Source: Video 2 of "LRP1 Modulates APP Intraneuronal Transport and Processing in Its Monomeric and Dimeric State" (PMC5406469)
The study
The authors express fluorescently tagged APP and LRP1 in cultured mouse neurons, follow them by live imaging, and use biochemistry to study how APP, as single molecules or as dimers, is transported and cut, and whether LRP1 matters for this.

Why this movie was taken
It belongs to the experiment in which each protein was expressed on its own. Primary hippocampal neurons from newborn C57BL/6J mice were transfected after 6 days in culture with either LRP1-GFP (an LRP1 mini-receptor tagged with GFP) or APP-RFP, and filmed 18-20 h later at 37°C and 5% CO2. The file does not say which of the two is shown. There is one panel in grey tones; signal appears dark on a light background, so darker means more tagged protein. The methods give one image every 200 ms for 30 s, which fits the 148 frames. No clock or scale bar is visible.

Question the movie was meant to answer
Where is the tagged protein in the neuron, and does it move along the neurites, in which direction and how fast?

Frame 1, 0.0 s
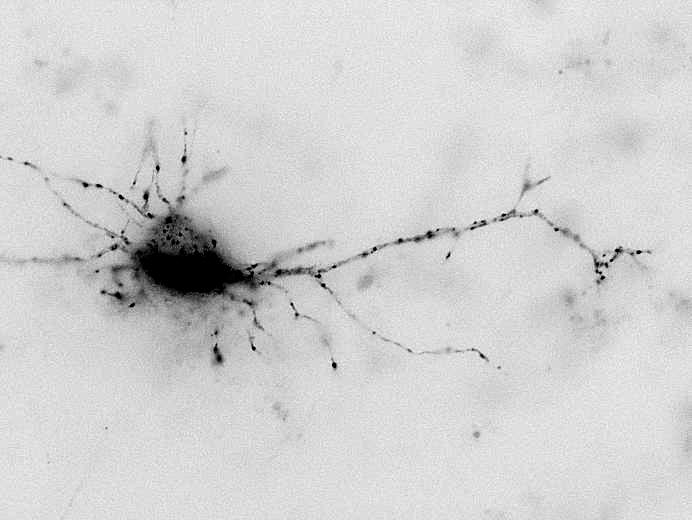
A single transfected hippocampal neuron is making a tagged membrane protein, either LRP1-GFP or APP-RFP, and has already distributed it far from the cell body. Both are type I transmembrane proteins, so each is synthesised in the ER, matured in the Golgi and moved onward in the membrane of vesicles. In neurons generally, kinesins carry such vesicles outward along microtubules and dynein returns endocytosed or degradative cargo; APP is a well-known fast kinesin-1 cargo, while LRP1 cycles rapidly between the surface and endosomes.

Here the protein is densest in the soma, in a saturated mass extending into the base of the longest process, probably ER and Golgi loaded by overexpression. The paler part of the soma holds separate puncta, likely endosomes, lysosomes or post-Golgi carriers, perhaps lying over the nucleus. Puncta also line the long process as far as its branched tip and stud the thinner neurites, so the protein is largely packaged in compartments rather than spread evenly. The largest beads on the short neurites could instead be swellings where material collects, a possible sign of stress.

The long process may be the axon, but no marker confirms it. One frame cannot separate moving carriers from stationary ones; the next 30 s will test that.

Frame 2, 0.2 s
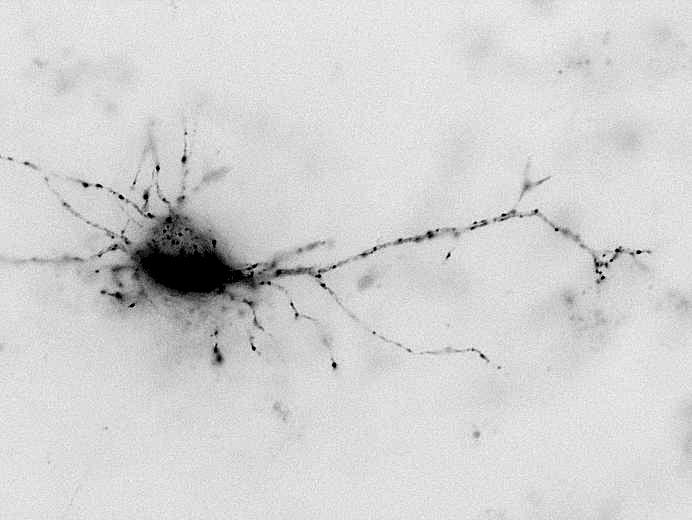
The neuron's tagged compartments show no clear displacement over these 0.2 s. The large beads on the short neurites, the puncta along the long process and the main cluster in the pale part of the soma keep their places, and the small differences in sharpness around the soma are no greater than frame-to-frame noise and compression.

This does not mean transport is off. In other neurons, APP carriers driven by kinesin-1 travel at roughly 1-3 µm/s, so even a fast one would advance only about 0.2-0.6 µm between frames, close to the width of its own blurred spot. Endosomes and lysosomes, which often pause or jitter, would shift even less. The interval therefore rules out only a large, sudden redistribution of the protein. Sorting moving carriers from docked compartments or swellings requires following the same puncta over seconds.

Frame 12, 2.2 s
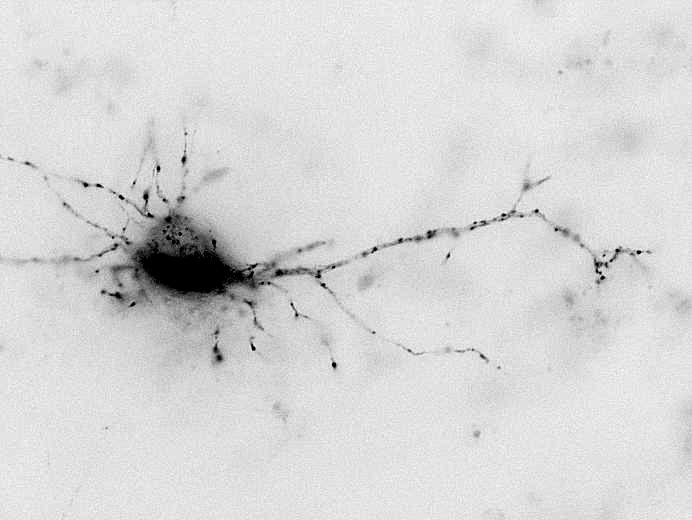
The neuron is running carriers along its thin side branch while its large compartments stay parked. A streak-like carrier beyond the farther of the branch's two midway beads heads toward the soma from about 0.7 s and is close to that bead by 2.2 s. If the soma is about 15-20 µm long, it moves at roughly 1.4-1.8 µm/s, a speed that needs a motor on microtubules rather than diffusion. Its elongated form suggests a tubule or a short train of vesicles. Inward movement would mean dynein if the branch is axonal, where microtubules point plus-end outward; in a dendrite, with mixed polarity, a kinesin could do the same.

The large beads on the short neurites, including those at their ends, do not travel in these 2 s. They may be docked or paused endosomes and lysosomes, or swellings holding trapped material. Most distinct puncta in the pale part of the soma also keep their places, and the dense somatic pool is saturated and would hide any vesicle leaving it. Along the long process the puncta are too crowded for a clear run in so short a time.

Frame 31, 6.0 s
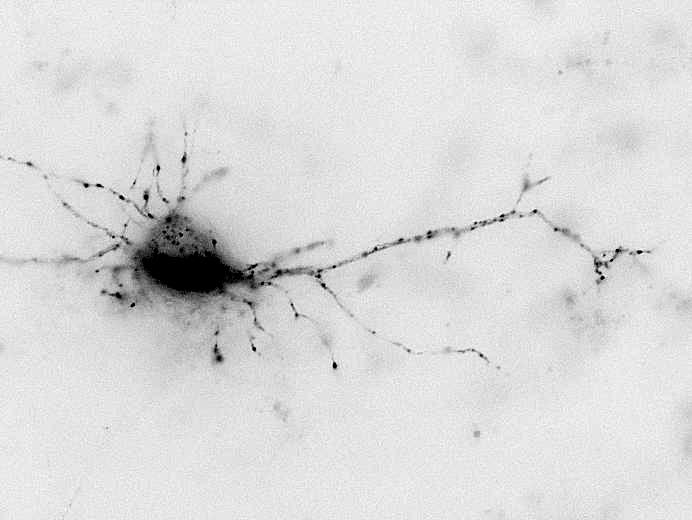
The neuron now moves tagged carriers both ways along the same thin side branch. The inward streak reaches the farther midway bead by about 3 s. From that bead an elongated carrier continues toward the soma at roughly 1 µm/s, perhaps the same one, while a second signal leaves on the distal side and heads outward. Beads like this could be places where carriers pause, meet or exchange material, but signals merge there and I cannot say which entering carrier becomes which leaving one. A short outward run also shows midway along the long process, and another begins in one of the beaded neurites opposite it.

The large beads on the short neurites have held position for 6 s. A brief pause between motor runs becomes a less likely explanation for all of them; anchored endosomes or lysosomes, or swellings with trapped cargo, fit better, though no marker distinguishes these. The main puncta in the pale part of the soma also keep nearly the same pattern, so they look as anchored as the neurite beads. Neither the soma nor the distal branches visibly gain or lose protein, as expected if the moving fraction is small beside the stationary pool.

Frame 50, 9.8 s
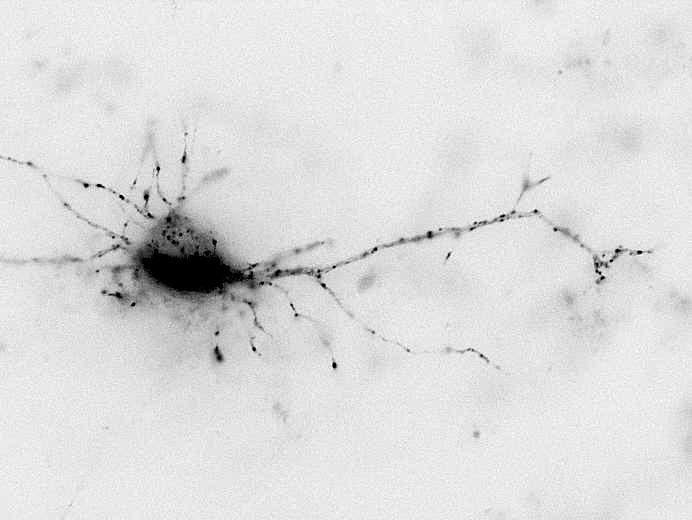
The neuron sends carriers in opposite directions along the side branch at the same time. The elongated inward carrier crosses from the farther midway bead to the nearer one, arriving at about 9.2 s, and a second follows it inward at roughly 1.1-1.4 µm/s. Meanwhile an outward carrier crosses the distal half at about 1.6-2 µm/s. In other neurons, tagged APP averages 1.6 µm/s outward and 0.8 µm/s inward (PMC6896704), so these speeds suit motor-driven vesicle transport without identifying the protein. In a beaded neurite opposite the long process, an outward carrier passes between beads that do not move. Those beads therefore do not block traffic.

The terminal bead on the short neurite below the soma starts to fuse its two lobes into one longer body. It loses almost no signal as it does so, and the small bead beside it stays sharp, so its contents are probably merging or being drawn together rather than going out of focus.

The other large neurite beads hold position, now for almost 10 s, and the main somatic puncta keep their pattern. No stream from soma to neurite can be seen, though the saturated mass would hide one.

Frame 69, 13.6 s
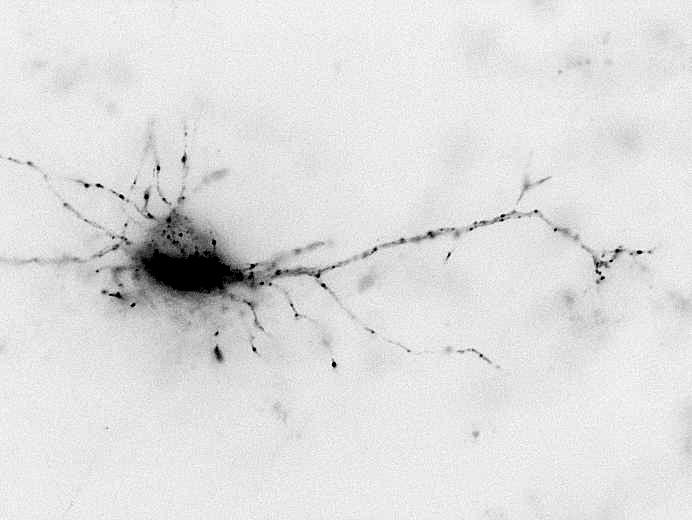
The neuron transports carriers in both directions along its long process as well as the side branch. An outward carrier covers about 6-8 µm of the long process between 9.2 and 12.8 s, at roughly 1.6-2.1 µm/s, and another moving inward crosses its path near 11.8 s. Both pass large puncta that stay put. The branch's outward carrier reaches the cluster near its tip at about 11.5 s, and that distal stretch lengthens slightly afterwards, which fits delivery of membrane or cargo there. A beaded neurite opposite the long process also carries an outward run.

Parked compartments can start to move. One punctum on the long process, still until about 8 s, has shifted roughly 1 µm outward by 12 s. The side branch's nearer midway bead begins to edge toward the soma just after two inward carriers reach it, though that timing may be chance.

The terminal bead below the soma completes its fusion into one narrower spindle at the same tip without losing signal abruptly, as coalescing contents would. Most other large beads have kept their places for almost 14 s, which favours anchored organelles or trapped cargo, and the main somatic puncta still hold their pattern.

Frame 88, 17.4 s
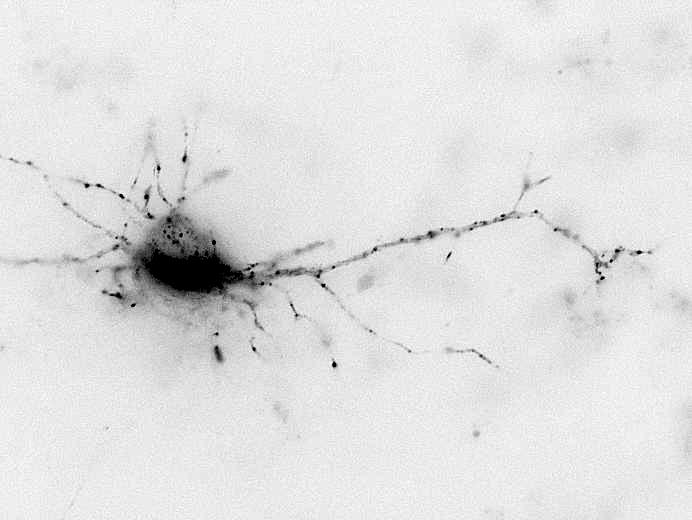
The neuron keeps transport running while some parked compartments begin to shift. On the side branch a carrier leaves the nearer midway bead at about 13.5 s and moves outward at roughly 1-1.4 µm/s, covering about 4-5 µm by 17 s. A beaded neurite opposite the long process carries another outward run past fixed beads. The stretch near the side branch's end stays slightly longer than before, so the material that arrived there has not been withdrawn.

The punctum that began moving on the long process now steps back and forth over about 1 µm. Opposing motors or a loose tether could both cause this. At the base of a neurite next to the soma, a bead that had been still for 16 s starts moving toward the cell body at about 16.5 s. At least this one was a parked organelle able to resume movement, not trapped cargo.

Most other large beads have stayed put for over 17 s, and the long process keeps its main puncta to the branched tip. The terminal bead below the soma becomes a slightly blunter rod at the same site, which may be further settling of its merged contents. The main somatic puncta hold their arrangement, as tethered compartments would.

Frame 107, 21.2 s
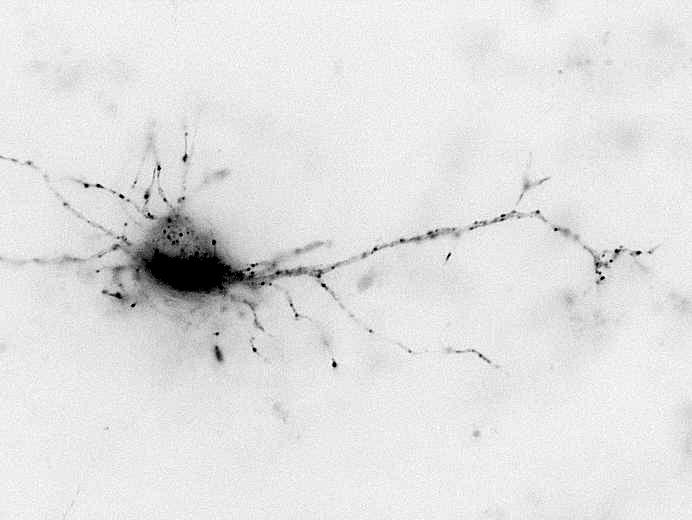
The neuron shows what is probably a carrier reversing direction. Between the side branch's two midway beads, the outward run ends at about 17.2 s and an inward one of the same speed, about 1-1.4 µm/s, starts at the same spot and returns to the nearer bead by 21 s. One vesicle switching between opposing motors would produce this, although a chance meeting of two carriers cannot be excluded. A second inward carrier crosses the proximal part of the branch at about 1.6-2 µm/s, while a faint one moves outward into the terminal stretch. Traffic on this branch is therefore two-way.

On the long process, outward carriers continue past fixed puncta, and the wandering punctum steps back near its starting place. The bead released at the neurite base next to the soma has moved about 1 µm toward the cell body and then slowed.

Most large beads on the short neurites have now kept their sites for over 21 s, as anchored organelles or trapped cargo would. The main puncta in the pale part of the soma also keep almost the same positions, so tethering explains them better than repeated motor steps. The terminal bead below the soma changes little.

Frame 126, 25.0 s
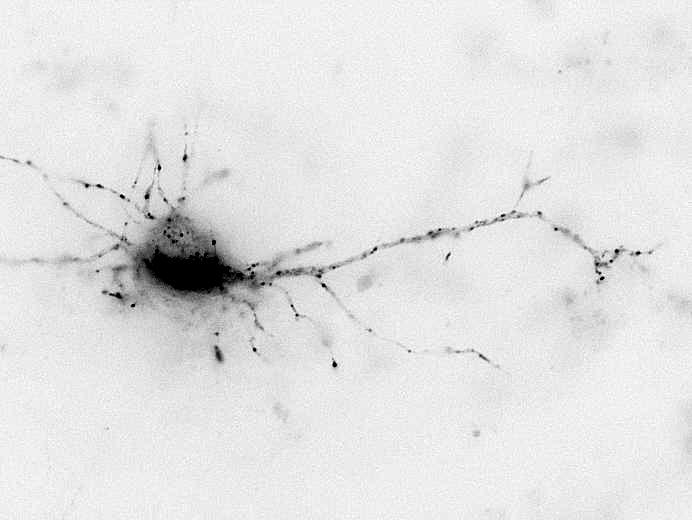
The neuron continues two-way transport with little net redistribution of its tagged protein. In the distal part of the long process, beyond its bend, a carrier runs outward at about 1.8-2.3 µm/s between fixed puncta, and another follows farther out from about 23.5 s. These runs show delivery still going on toward the branched tip. In the proximal side branch one carrier moves outward at about 1.5-2 µm/s while another travels toward the soma. Most large beads beside these tracks do not move, so fast carriers and stationary compartments share the same neurites.

The terminal stretch of the side branch forms one dense streak, and from about 24 s its outer end begins to draw back toward the soma. Its inner bead stays put, so the whole branch is not shifting; material is moving inward, or the fine tip is retracting. Next to the soma, the bead released earlier joins the group at the neurite's base.

The terminal bead below the soma keeps its merged shape, so its fusion was lasting. The main somatic puncta and a dense punctum at the soma's edge stay in place, which supports anchoring over export.

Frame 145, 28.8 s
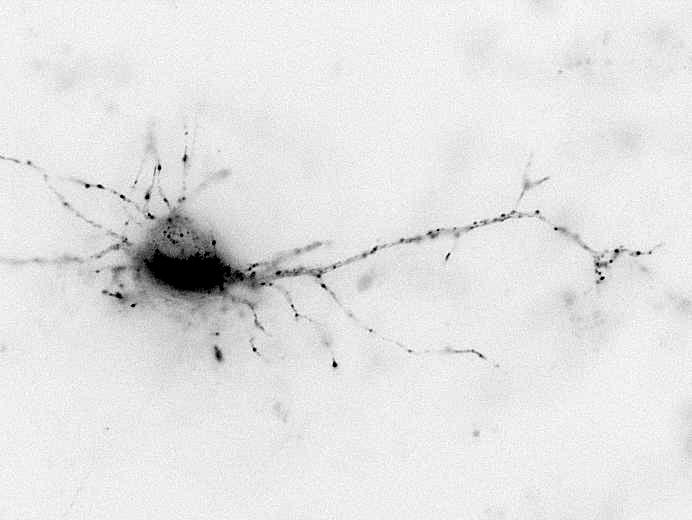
The neuron draws material back from the end of its thin side branch. The dense streak there shortens steadily by about 1 µm or a little more, its outer end approaching the inner bead at roughly 0.2-0.3 µm/s until a compact spot remains. That is much slower than the vesicle runs, so retraction of the fine tip or inward gathering of one compartment fits better than a free carrier. A membrane marker would be needed to tell these apart.

Outward traffic continues but is sparser among the signals I can follow. A carrier in the long process completes its run toward the branched tip by about 26 s, and a faint one crosses between the side branch's midway beads at about 1.7-2.1 µm/s. The wandering punctum on the long process still moves back and forth close to where it began.

The terminal bead below the soma becomes shorter as its inner, tapered part fades gradually. Other beads stay equally sharp, so a general focus change does not explain this; material may be collecting in the outer part. Most large neurite beads never left their sites, and the somatic puncta keep their pattern apart from a faint pair that has crept about half a micrometre.

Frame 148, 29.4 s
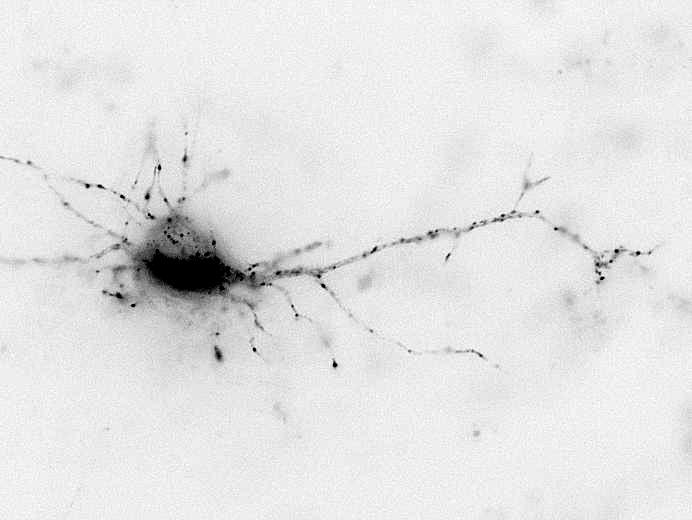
The neuron shows no resolvable redistribution of its tagged protein over these last 0.6 s. The somatic puncta, the neurite beads and the main puncta of the long process all stay in place, the side branch keeps the compact spot at its end, and the terminal bead below the soma keeps its shorter form. At 1-2 µm/s a carrier would advance only about 0.6-1.2 µm, too little to separate a new run from the faint puncta around it.

The observation as a whole supports two pools. A large stationary pool fills the soma and the beads of the neurites, as anchored organelles, swellings or secretory membranes would. A smaller mobile pool travels both ways along the long process and its side branch at about 1-2 µm/s, passing the stationary beads, and also moves outward in a beaded neurite on the opposite side. A few parked compartments can start to move or change shape.

These directions and speeds fit kinesin- and dynein-driven vesicles, but no motor was tested. They do not show whether the protein is APP or LRP1.

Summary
The neuron synthesises a tagged type I membrane protein, APP or LRP1, and packages it into compartments throughout the cell. From 0.0 s the protein already fills a saturated somatic pool, probably ER and Golgi, and forms puncta out to the branched tip of the longest process, so delivery largely preceded filming.

Over 29.4 s most of this protein stays in place. Large neurite beads and most puncta in the pale part of the soma move by little more than the measuring error. A smaller pool travels fast and in both directions. In the thin side branch, elongated carriers move toward the soma (0.7-3 s and 3-10 s) while others move outward (6-11.5 s). In the long process, outward and inward carriers cross at about 11.8 s, and outward runs continue at 17-26 s. Some parked compartments change: the two lobes of the terminal bead below the soma merge by about 11 s, a bead at a neurite base starts toward the soma at 16.5 s, and the end of the side branch draws back from about 24 s. Signal fades gradually everywhere, as bleaching would cause.

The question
The movie answers this largely. The protein is densest in the soma and punctate along the neurites to their distal ends. It moves along the neurites in both directions: outward and inward runs are both common in the side branch, outward runs are somewhat easier to find in the long process, and runs in one beaded neurite on the opposite side are mainly outward. If the soma is 15-20 µm long, runs go at about 1-2 µm/s in either direction and cover about 2-10 µm. For comparison, APP-EGFP in other neurons averages 1.6 µm/s outward and 0.8 µm/s inward (PMC6896704). Without a scale bar these speeds are approximate, and crowding hides many carriers, so I cannot give a reliable mobile fraction. The movie does not reveal whether the protein is APP or LRP1, nor which neurites are axonal.

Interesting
First, carriers pass through or pause at beads that do not move, and one outward run in the side branch turns into an inward run at the same speed at about 17.2 s. This may be one vesicle switching between opposing motors. I am confident of both runs, less so that they are one vesicle. Photoactivating single carriers, and inhibiting dynein or kinesin-1, would test this.

Second, the terminal bead below the soma merges its two lobes between about 8 and 11 s with almost no loss of signal, while neighbouring beads stay sharp. It could be fusion of two organelles, or two neighbours drawn together inside a swelling. I am fairly confident of the merging, not of its cause. Rab5, Rab7 or LAMP1 markers with a cytosolic fill would tell these apart.

Third, the nearer midway bead of the side branch shifts about 0.6 µm toward the soma between 9 and 17 s, starting around the arrival of two inward carriers, while the farther bead barely moves. General drift of the branch therefore does not explain it. Carriers may pull on or fuse with a parked compartment, but with one case this may be coincidence. Counting bead shifts against carrier arrivals in many neurites would test it.

